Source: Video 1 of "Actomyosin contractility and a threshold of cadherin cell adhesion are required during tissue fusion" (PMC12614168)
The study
The authors culture and film midface tissue from mouse embryos to examine the cell behaviours behind upper lip formation, when the medial nasal process (MNP) and lateral nasal process (LNP) join. They also test the roles of actomyosin contractility, cell death and cell-cell adhesion.

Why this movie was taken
It is part of the basic description of wild-type tissue, and the youngest of three stages filmed (6 tail somites, about embryonic day 10.0). The explant, embedded in agarose, is untreated apart from SiR-Actin, a live probe that binds F-actin; brighter signal means more labelled F-actin. There is one panel, a 3D rendering of spinning disk confocal images of the region where the MNP and LNP meet; the frames do not label which side is which. Images were taken every 10 or 20 min (which is not stated for this movie); the printed clock (h:mm:ss) runs from 0:00:00 to 18:00:29. Probe signal rises over time, so display thresholds were adjusted during the movie. Scale bar 50 µm.

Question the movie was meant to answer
How is F-actin distributed in the tissue where the nasal processes meet, and does its distribution change over time?

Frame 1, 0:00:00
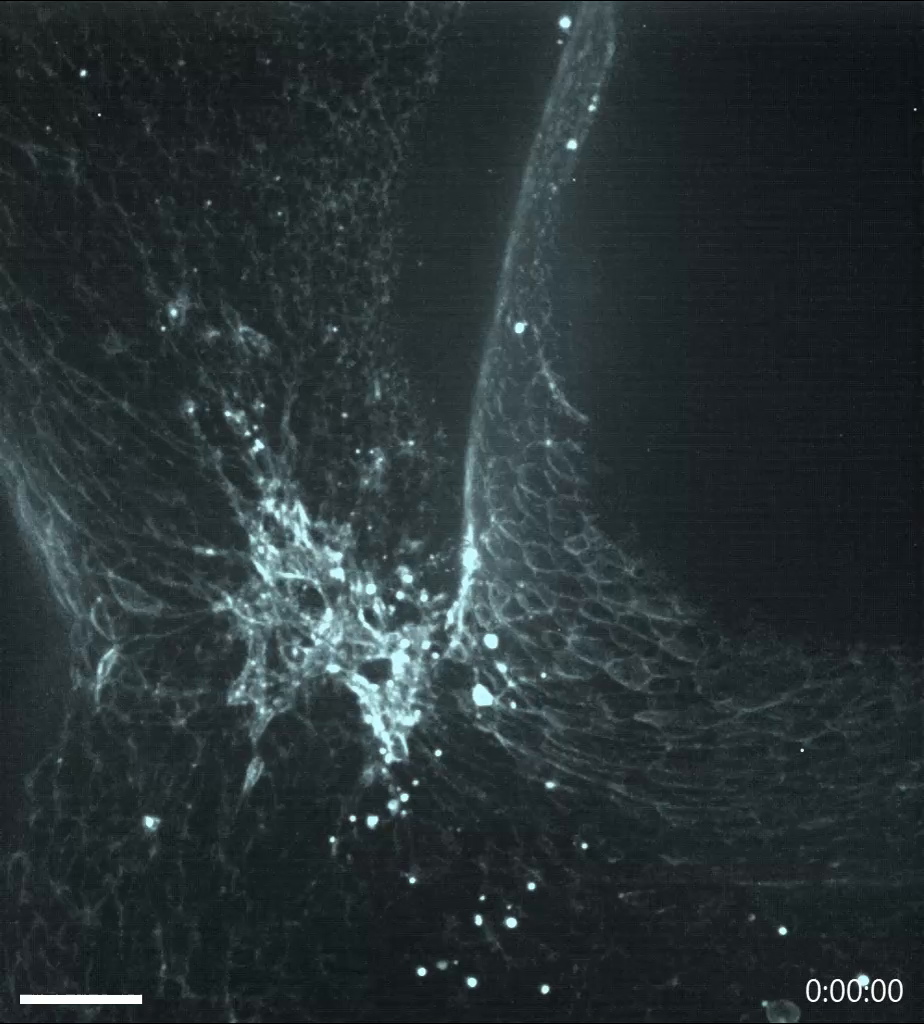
The MNP and LNP are two outgrowths flanking the nasal pit, each a core of neural crest-derived mesenchyme under a thin epithelium. In mouse lip formation they meet at the base of the pit, their epithelia adhere into a seam, and the seam cells are then removed by some mix of migration, extrusion and death so that the mesenchyme becomes continuous. Actomyosin could drive this by shrinking cell surfaces and pulling neighbours inward. SiR-Actin reports where F-actin is concentrated, though not whether it is under tension.

At this early stage the processes already meet, and F-actin is far from uniform. Cells at the junction form a dense, irregular actin-rich cluster, while the surrounding epithelium has only thin cortical outlines. On one flank those outlines are polygonal near the junction and become stretched farther away; on the other, elongated cells and fibres point toward the cluster, as if the tissue were being drawn in, although a still frame cannot show pulling. A continuous actin-rich line follows the free edge of one process into the junction. It may be a supracellular cable, or partly a folded edge seen side-on. Round bright bodies in and around the cluster are probably dying or extruded cells, but no death marker confirms this.

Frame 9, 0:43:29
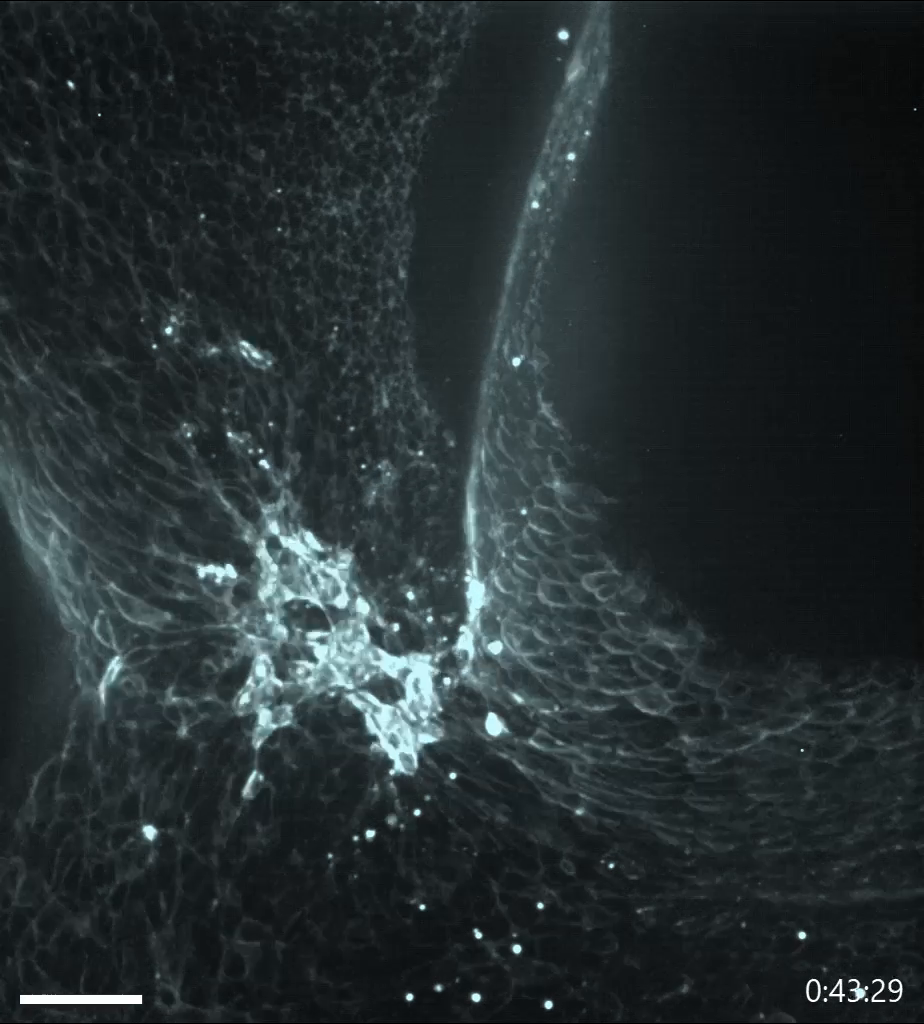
The junction cells are reorganising their actin within minutes, while the tissue around them shifts unevenly. The irregular, speckled cluster resolves into thicker actin-rich cells and strands around dark openings, and its lower lobe becomes more solid. The openings gain smooth, curved rims, most clearly between about 16 and 27 minutes. Such rims would fit cells pulling on shared contacts, but they could also be cells spreading around a gap or an underlying unlabelled cell. A small actin-bright group also appears beside the cluster and persists, so local remodelling is not limited to its core.

Several round bodies between the cluster and the actin-lined edge are lost or no longer distinct, possibly through shedding or engulfment. Cortical outlines sharpen across the surrounding epithelium too, so part of the brightening is probably probe uptake. The flank of the lined process moves about 15 µm, the cluster about 9 µm and the opposite process only 4–5 µm, all in much the same direction. Rigid drift would not do this; tilting, growth or a slide of the lined process past its neighbour could. The gap above the junction stays about 43–45 µm wide, so actin remodelling is visible here without measurable zippering.

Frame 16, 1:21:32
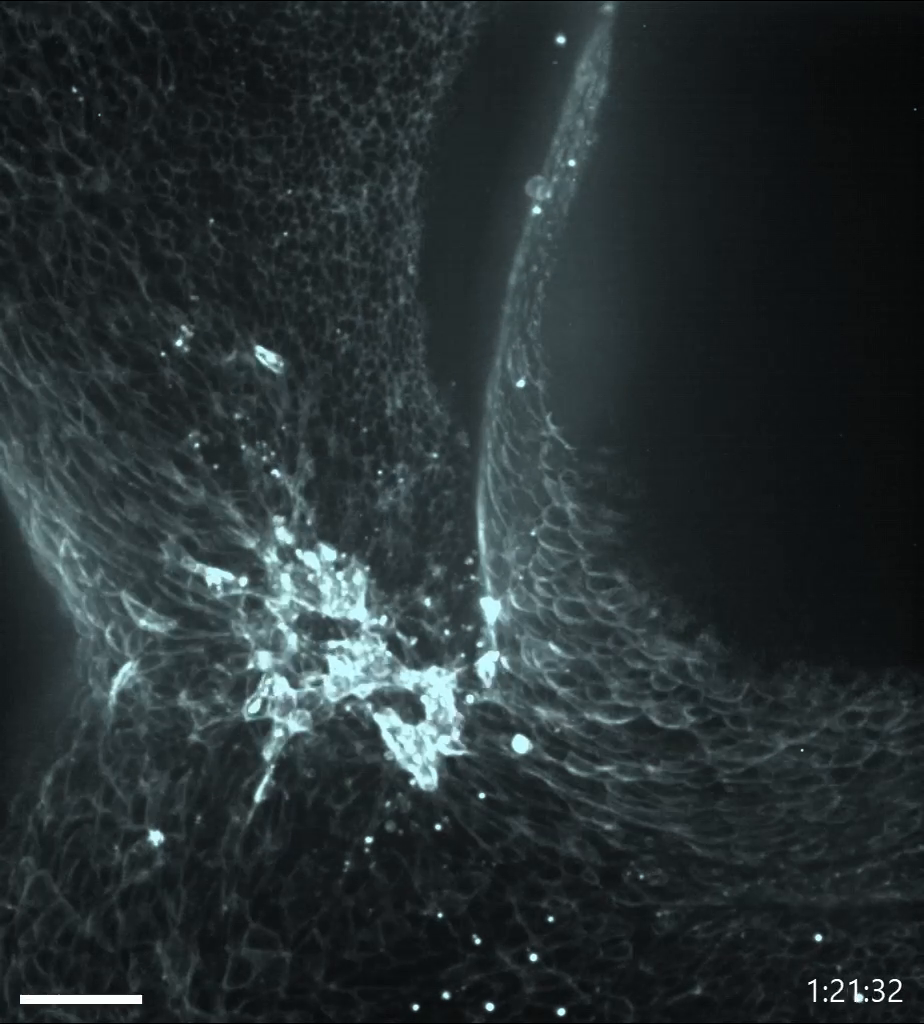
The junction cells are now pulling or spreading into an open, strand-linked network rather than closing into a compact mass. The lower lobe, which had looked more solid, opens around a dark space that enlarges mainly by about 65 minutes and keeps a curved actin-rich rim, while the central opening becomes a wider slot. Cells tugging on shared contacts or crawling around an unlabelled cell could both produce this. The lobe also moves away from the opposite arm of the cluster by several micrometres, more than uniform drift predicts, although 3D tilting could contribute.

At the cluster's periphery, a trailing cell becomes spindle-shaped while still tethered, and the small satellite group stretches toward the core, suggesting traction or directed migration. The actin concentration at the base of the lined edge separates into two masses. From about 54 minutes, a pale round cell or bleb protrudes from that edge; mitotic rounding and extrusion are both possible. The gap between the processes shows no convincing closure.

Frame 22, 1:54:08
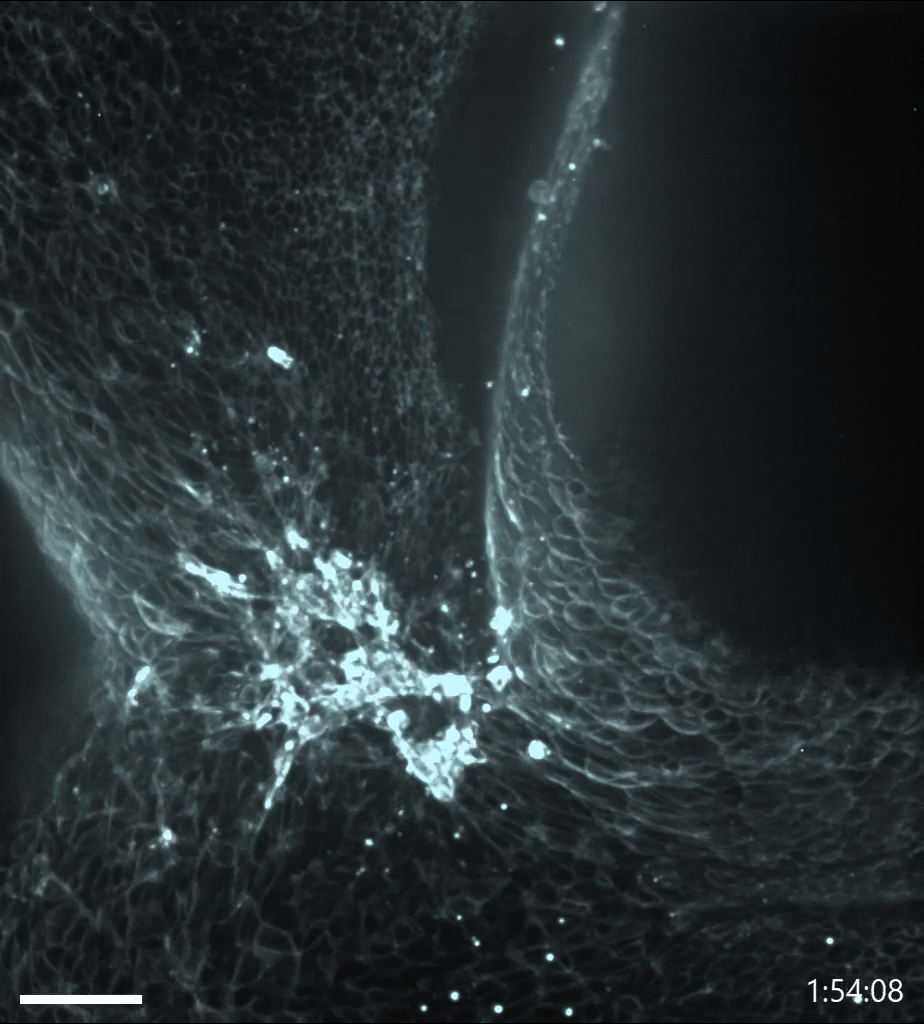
The junction cells are stretching their network further while staying linked, so the cluster still shows no sign of compacting. The opening in the lower lobe enlarges, most visibly in the last ten minutes or so, leaving a wedge joined to the upper arm by narrow actin-rich cells. The wedge's tip largely follows local drift, so its cells are more likely thinning or rearranging around the gap than migrating away as a unit. The central opening instead becomes smaller and rounder, which argues against uniform pulling-apart. The cells along the cluster's underside now form a smoother arch into the spindle-shaped cell, possibly a tension-bearing strand.

The satellite group lengthens toward the core, while a crescent-shaped cell on that flank condenses into a compact, broken shape, perhaps retracting or dying. Farther out in the epithelium, a round actin-rimmed cell appears by about 1:43, probably entering mitosis or extruding. The bleb on the lined edge has lasted an hour without dividing, making mitosis less likely. The processes have not visibly zippered.

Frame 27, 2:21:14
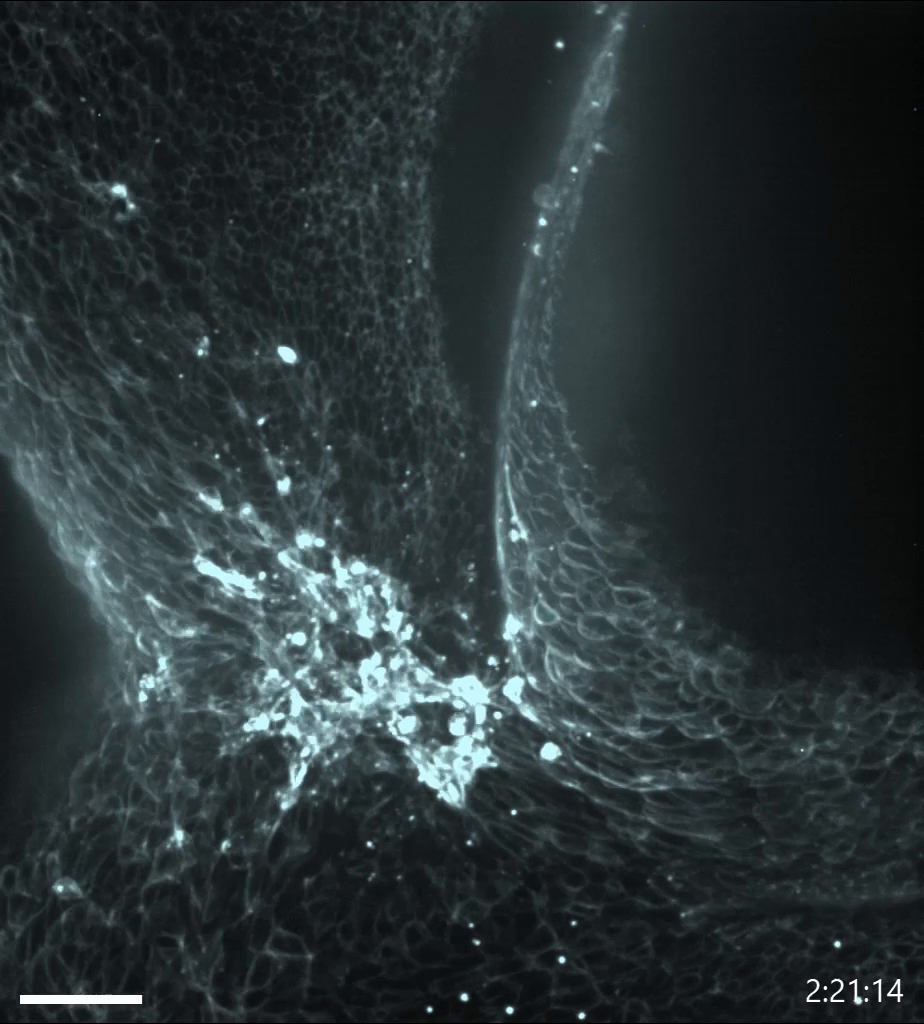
The junction network stops opening and begins to break into smaller units. Round actin-rich cells or bodies now occupy the lower opening, one along its rim and another newly distinct on the opposite side by 2:21, so the gap is partly filled. They may be neighbours moving in or cells rounding up to leave the epithelium. The smooth underside arch turns ragged by about 2:05 and the spindle-shaped cell later shortens and beads, so any tension-bearing strand there was transient.

Actin-rich bodies also become prominent around the cluster, including on the side nearest the gap. An elongated cell at the outer flank breaks into small bright pieces. The round cell farther out does the same instead of dividing, so the earlier mitosis option now looks unlikely: apoptosis with extrusion is more probable, though no death marker confirms it.

Along the lined edge, a cell rounds up beside a brightening strand. The flank of the lined process shifts about 6 µm and the opposite process 2–3 µm, so they do not move as one, but there is no clear zippering.

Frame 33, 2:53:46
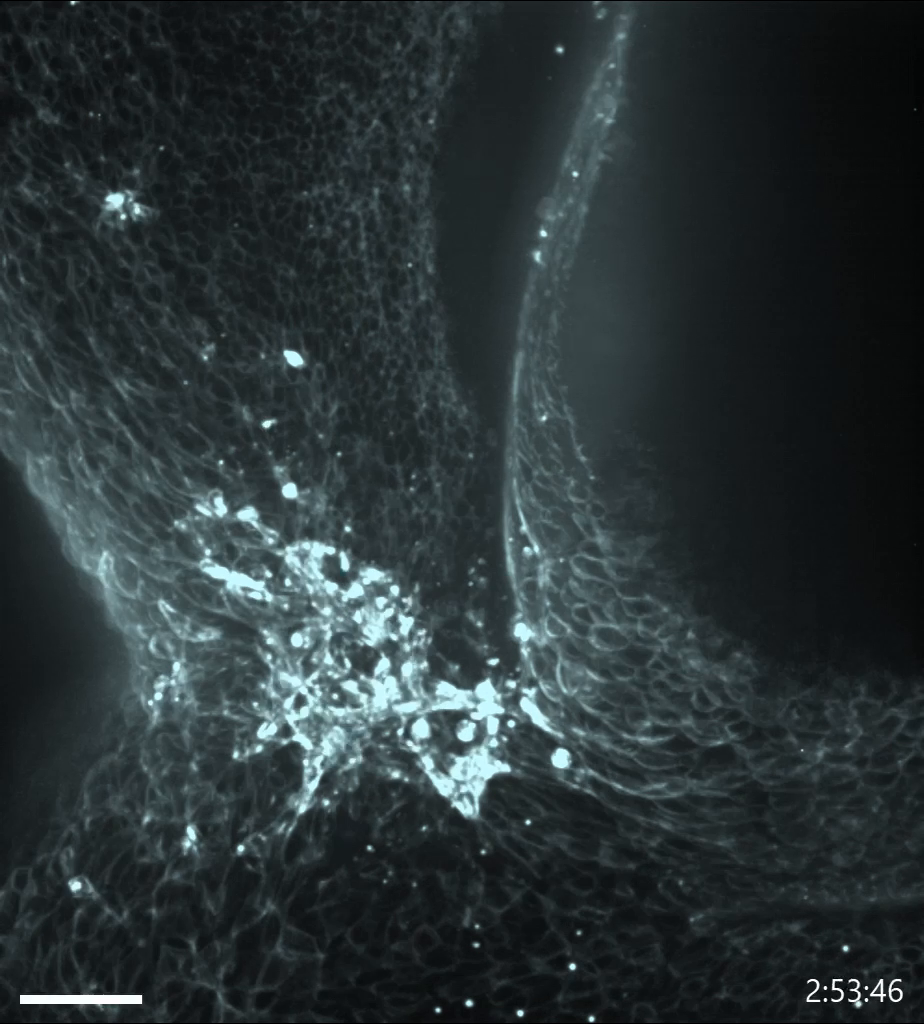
The junction cells keep exchanging contacts without breaking the network apart, so the fragmentation suggested at 2:21 was only partial. The trailing cell strand beneath the cluster, which had shortened and beaded, lengthens again from about 2:37 and rejoins a smoother arch. The earlier reading that any tension-bearing strand was lost needs softening: this structure seems to contract, relax or protrude in cycles. The two round bodies in the lower opening barely shift relative to its rim and neither fills it nor leaves, which fits cells stalled in rounding or debris held by neighbours.

Beyond the cluster's upper flank, the satellite cells become a looser chain of bodies, while cells near them spread around a new small opening. At the base of the lined edge, one rounded actin mass stretches along the neighbouring elongated cells, probably by traction or migration. The distant fragmented cell breaks up further, supporting apoptosis. The flank of the lined process moves about 6 µm while the opposite process moves about 2 µm, so the two slide or tilt relative to each other; zippering is still not evident.

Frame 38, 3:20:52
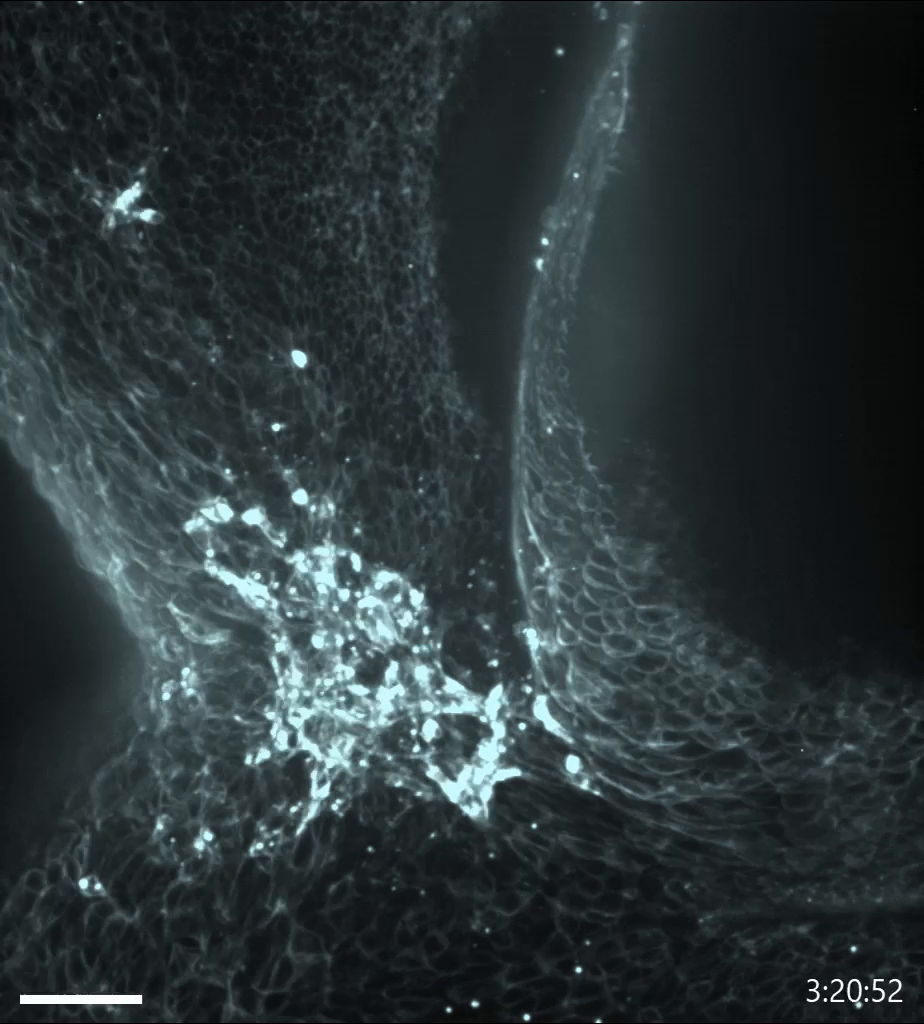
The junction cells keep clearing and refilling the spaces in their network instead of closing it steadily. In the lower opening, the round body nearest the lined edge is gone as a separate object by about 3:04, while the adjacent rim thickens into a continuous column. It may have spread into the rim, been engulfed or been shed; its partner persists, so the two were not equally stalled. The central opening reopens with a curved strand along one side at 3:04–3:10, then is largely covered by 3:15 as neighbouring cells gather into a rounded whorl, probably through local contraction or crawling.

Satellite cells lengthen and nearly link with the cluster's upper flank, outlining a loop. The trailing strand's far end clumps again, fitting repeated extension and retraction.

The distant "fragmented" cell grows elongated lobes with fine radiating processes, so my apoptosis reading needs weakening: a living protrusive cell, perhaps a phagocyte handling debris, is equally plausible. The lined process again shifts farther than the opposite one, by about 6 against 2 µm, without visible zippering.

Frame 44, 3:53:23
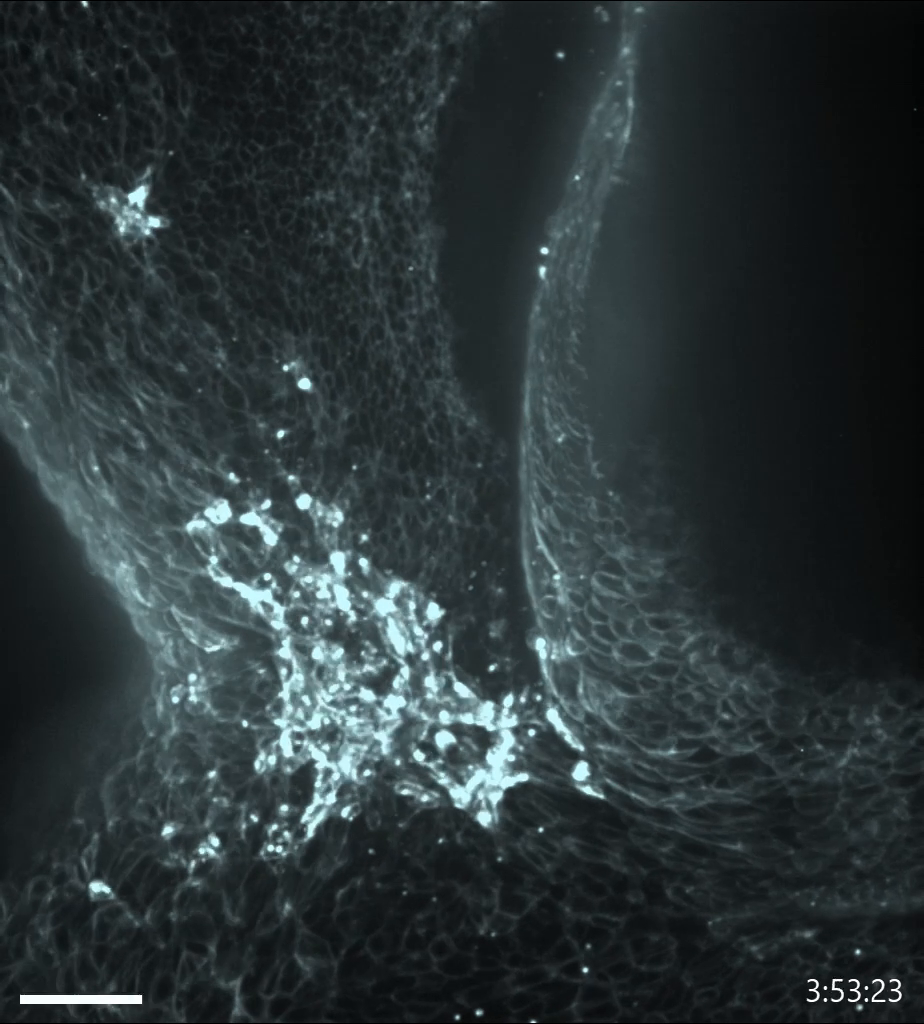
The junction cells loosen again, which fits repeated cycles of gathering and release better than progressive compaction. The rounded whorl reported at 3:20 breaks up by about 3:31: its cells draw into an elongated actin-rich streak beside a reopened central space, which is partly bridged again by 3:53. The lower opening stays open with its persistent round body inside, but the strand across its upper side thickens at 3:31–3:37 and then becomes beaded, perhaps as contacts contract and let go. The satellite loop, by contrast, holds its shape.

The distant lobed cell becomes a compact, granular star with short processes. That is compatible with a phagocyte filled with debris or with a dying cell. An isolated body between it and the cluster leaves small fragments behind and lies several micrometres closer to the cluster, mostly after 3:47, suggesting fragmentation or migration.

The lined edge shifts slightly farther than nearby cluster landmarks, possibly through tilting; the gap shows no zippering.

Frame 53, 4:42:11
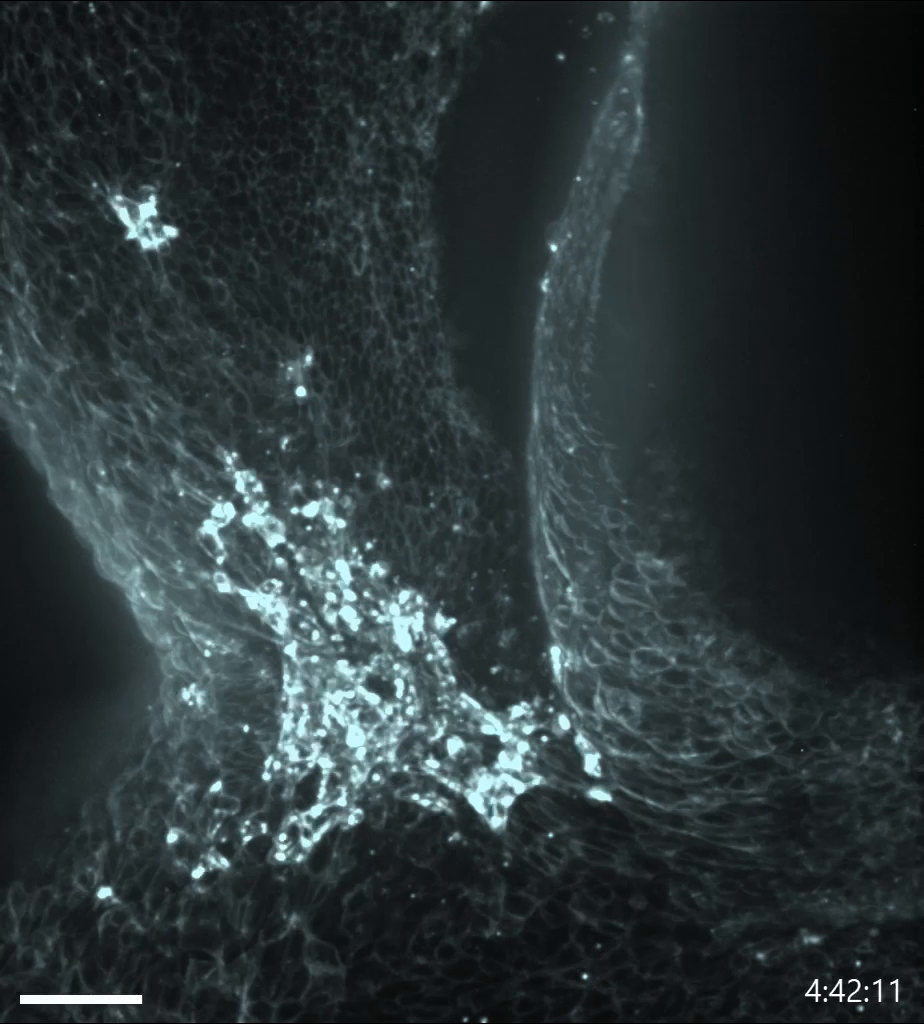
The junction cells are breaking their actin up into many small round bodies while the cluster as a whole holds together. From about 4:20 the streaks and strands of the core give way to dense beads and small rings, which fits cells blebbing, fragmenting or being engulfed by neighbours. Many cells rounding up at once would look similar, and without a death marker apoptosis is only the likeliest guess.

The cluster's flanks become smooth, inward-curving edges between anchored arms, as expected if its rim carries tension, and fine fibres run into it from the outer flank. Beneath it, the trailing strand opens into a loop around a dark space by about 4:20. The lower opening shrinks as its rim thickens, and a chain of small bodies extends outward from the satellite group.

The distant star-shaped cell becomes lobed again but stays in place, so a phagocyte is possible. The isolated body makes no clear further approach to the cluster, weakening my migration suggestion. Zippering is still absent.

